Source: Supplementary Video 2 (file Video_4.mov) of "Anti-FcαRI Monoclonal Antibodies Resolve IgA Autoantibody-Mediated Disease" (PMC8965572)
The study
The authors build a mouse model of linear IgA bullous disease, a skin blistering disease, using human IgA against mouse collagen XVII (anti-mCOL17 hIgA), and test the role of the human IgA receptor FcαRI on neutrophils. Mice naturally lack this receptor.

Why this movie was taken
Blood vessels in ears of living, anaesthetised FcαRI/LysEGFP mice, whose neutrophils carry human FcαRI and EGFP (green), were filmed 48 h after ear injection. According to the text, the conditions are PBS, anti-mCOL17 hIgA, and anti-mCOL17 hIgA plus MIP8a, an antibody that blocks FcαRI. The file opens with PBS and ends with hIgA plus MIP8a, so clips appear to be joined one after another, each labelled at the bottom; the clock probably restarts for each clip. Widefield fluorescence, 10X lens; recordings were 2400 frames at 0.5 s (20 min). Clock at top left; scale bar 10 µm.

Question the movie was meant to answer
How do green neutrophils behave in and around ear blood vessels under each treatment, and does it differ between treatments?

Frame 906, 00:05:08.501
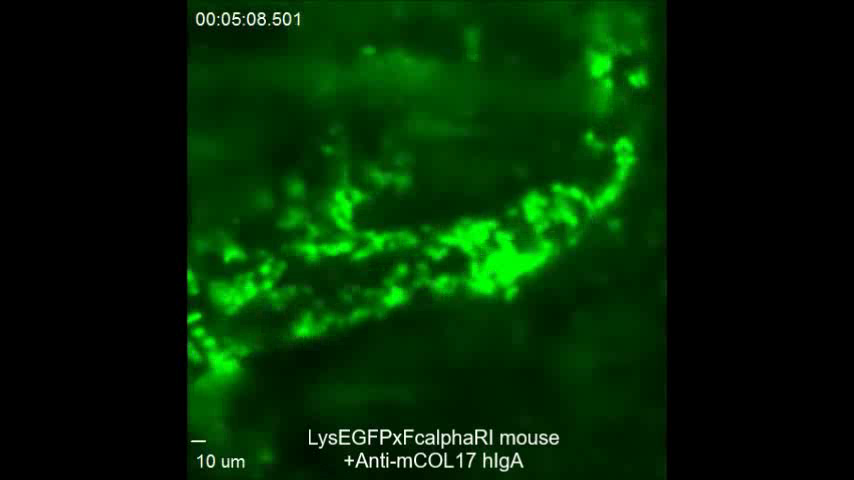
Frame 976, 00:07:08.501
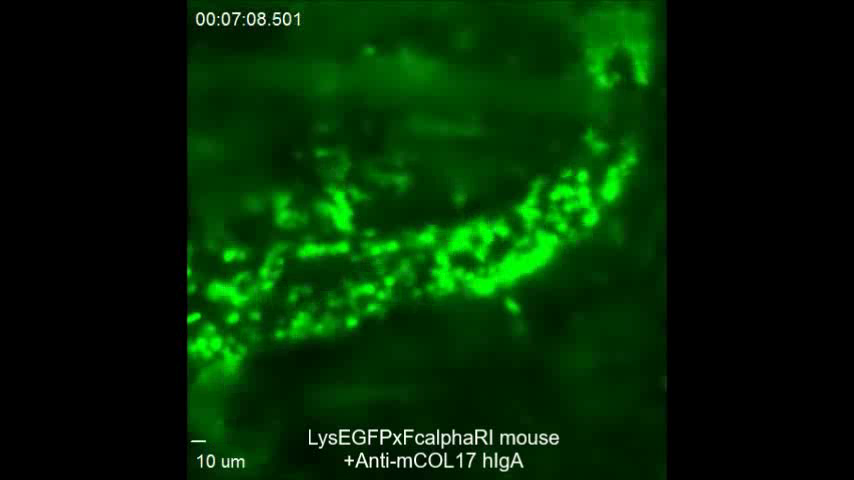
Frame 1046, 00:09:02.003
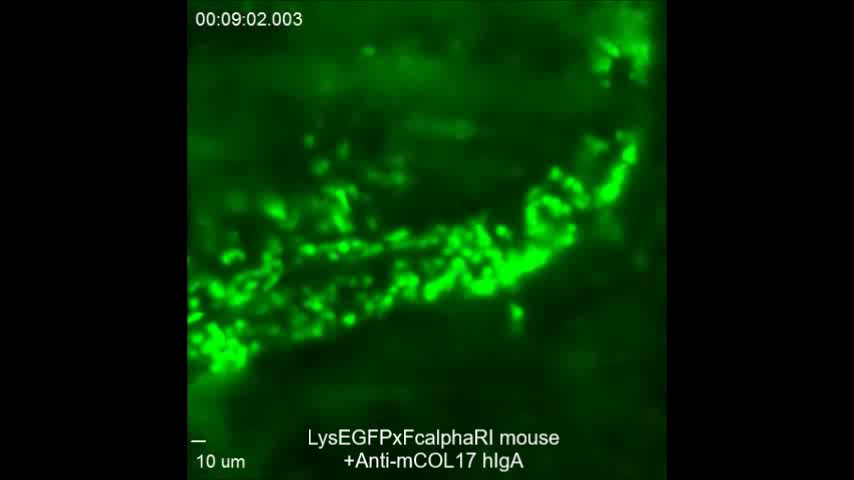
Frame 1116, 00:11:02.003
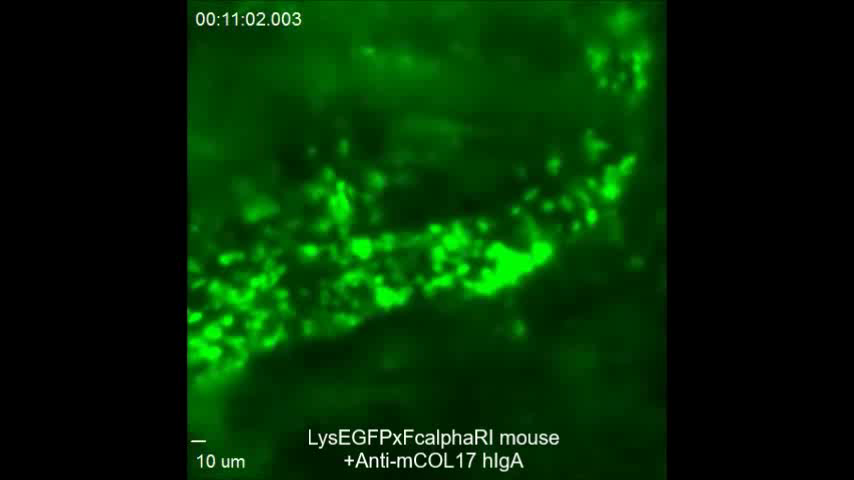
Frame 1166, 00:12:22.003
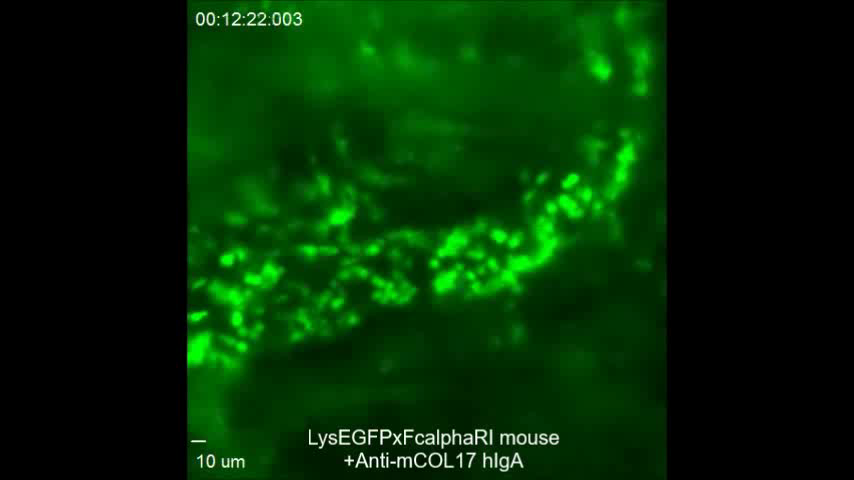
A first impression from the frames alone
Neutrophils repeatedly form a ring around a dark void at nearly the same place. Seen: a ring of cells around a dark space near the inner side of the bend is clear around 7:08, again at 14:09, and arcs or partial rings recur there around 12:22 and 19:56; the notes also report one at 2:55. The members change but the site stays roughly the same. Inference: random clumping would not obviously return to one place, so something unlabelled may organise the cells: inflow from a small tributary, a recirculation zone, a valve or fold, or a platelet or fibrin aggregate that neutrophils surround. No note explains why rings return.

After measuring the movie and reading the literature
Neutrophil rings recur near a vessel bend
In one inflamed mouse ear vessel, white blood cells repeatedly outline dark holes near a bend; one spot is enclosed in 77 of 179 sampled frames, vessel shape and crowding account for much but perhaps not all of this, and what holds the spot open is untested.

No test here can name what organises the cells: nothing but neutrophils is labelled, and the pattern rests on one vessel. The other files are a duplicate and sparse controls.

The vessel in the IgA-treated FcalphaRI ear is crowded with neutrophils along both walls, with a bright mass on the outer side of the bend. Dark holes enclosed by cells are really visible; drift is under 2 px and frames are not repeated.

The claim of one recurring place is only partly right. The named rings lie from about (461,264) to (499,249), spread over about 25 um; one of five named times gave no detection above threshold, and the 7:08 frame holds four at once. Rings also form along the rest of the vessel. The 7:08 site is enclosed in 29 of 179 frames, none in the last quarter, and follows image sharpness.

A neighbouring site, (461,260), is the persistent one: 77 of 179 frames, in 23 runs, most of them brief. Sliding the ring maps along the vessel removes its peak (p about 0.005), so position is not arbitrary.

Much of this is ordinary. The site lies midway between the wall rows. Early in the clip it is simply the end of the cell-poor lumen; from about five minutes a standing bar of brightness at x=440-448 shuts it off. A scrambled movie keeping local brightness gives as many rings and the same map, but that test could not have detected an implanted organiser. A stricter version that keeps only coarse geometry does detect an implant. It explains the 7:08 site fully, yet gives the persistent site in 21-35% of frames against 43% observed; none of eight surrogates reached it, which is suggestive, not significant. With finer detail kept, one of eight did.

My reading is that packed walls plus long-stuck cells forming that bar make the recurrent hole. The bar is seen; that it consists of stuck cells is inferred. Inflow from the small side branch drawn in Fig 2A is a fair untested alternative. An aggregate is not excluded, though early continuity with the dark lumen and mostly brief closures speak against it.

The paper reports wall accumulation and cell counts; none of its six figures shows rings. The nearest paper opened shows vessel geometry steering leukocyte adhesion to the sides. Real voids, overstated single-site recurrence, mainly geometry, with a small local remainder of unknown cause.

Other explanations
1. Tributary inflow or flow separation keeping a patch cell-poor (about 17%). FOR: local excess at B; Fig 2A draws a small side branch meeting the inner wall at roughly x=470-490 (my mapping); dark inner cleft at (515,225-240). AGAINST: B is mid-lumen between wall rows, not at the drawn mouth; no flow tracer.
2. Unlabelled platelet, fibrin or other aggregate encircled by neutrophils (about 7%). FOR: B is closed off in about half the frames for 15 min and only weakly tied to sharpness. AGAINST: most closures last 1-3 kept frames; early on B is continuous with the dark lumen; voids reshape and A opens onto the cleft over 985-1001. Not excluded.
3. Valve or wall fold (about 3%): compatible with a fixed bar, nothing visible supports it; a fold present throughout should show in the first quarter too, and does not.
4. Position-free random clumping (about 3%): disfavoured by the sliding null, though that null also destroys ordinary vessel geometry.
5. Drift, repeated frames or compression: not supported; sharpness does contribute to detection at A.

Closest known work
Nearest opened: PMC6008471 (by passage). In inflamed pial vessels leukocytes adhere preferentially at expansions; in microchannels erythrocytes drive them to side walls and away from the centre. Same: geometry sets where cells sit and leaves the centre poor in adherent cells. Differs: no rings, other tissue, no IgA. Left as new: only the ring description and the possible local excess at one spot in one vessel.
PMC10407253 (by passage): later neutrophils adhere near earlier ones. Same: repeated use of sites. Differs: cultured endothelium, no voids.
PMC8089477 (by passage): neutrophils cluster around captured E. coli in lung microvessels. Differs: has an identified target.
PMC8437435 (abstract opening only): transmigration hotspots; related to site preference only.

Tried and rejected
Hole-filling detector: missed or merged voids, replaced by a 12-sector ring score. First Monte Carlo returned nothing. Simulated-cell null: positive control failed (0.37 against 5.4 rings per frame), discarded. Pixel-marginal surrogate: failed its implant test, used for sufficiency only. First smeared run ran out of time after one setting (8 px: B 0.39 mean, 0.447 maximum of 4); redone in a check. Idea that contrast explains the long episodes: holds for A, not B, whose second 13-frame run began at 1313 when sharpness was low. Idea that the bridging cells at B are all transient: dropped, as the bar stands in quarters 2-4. Member turnover not measurable in every 4th frame; intensity correlation falls from 0.71 at 6.7 s to 0.32 at 67 s.

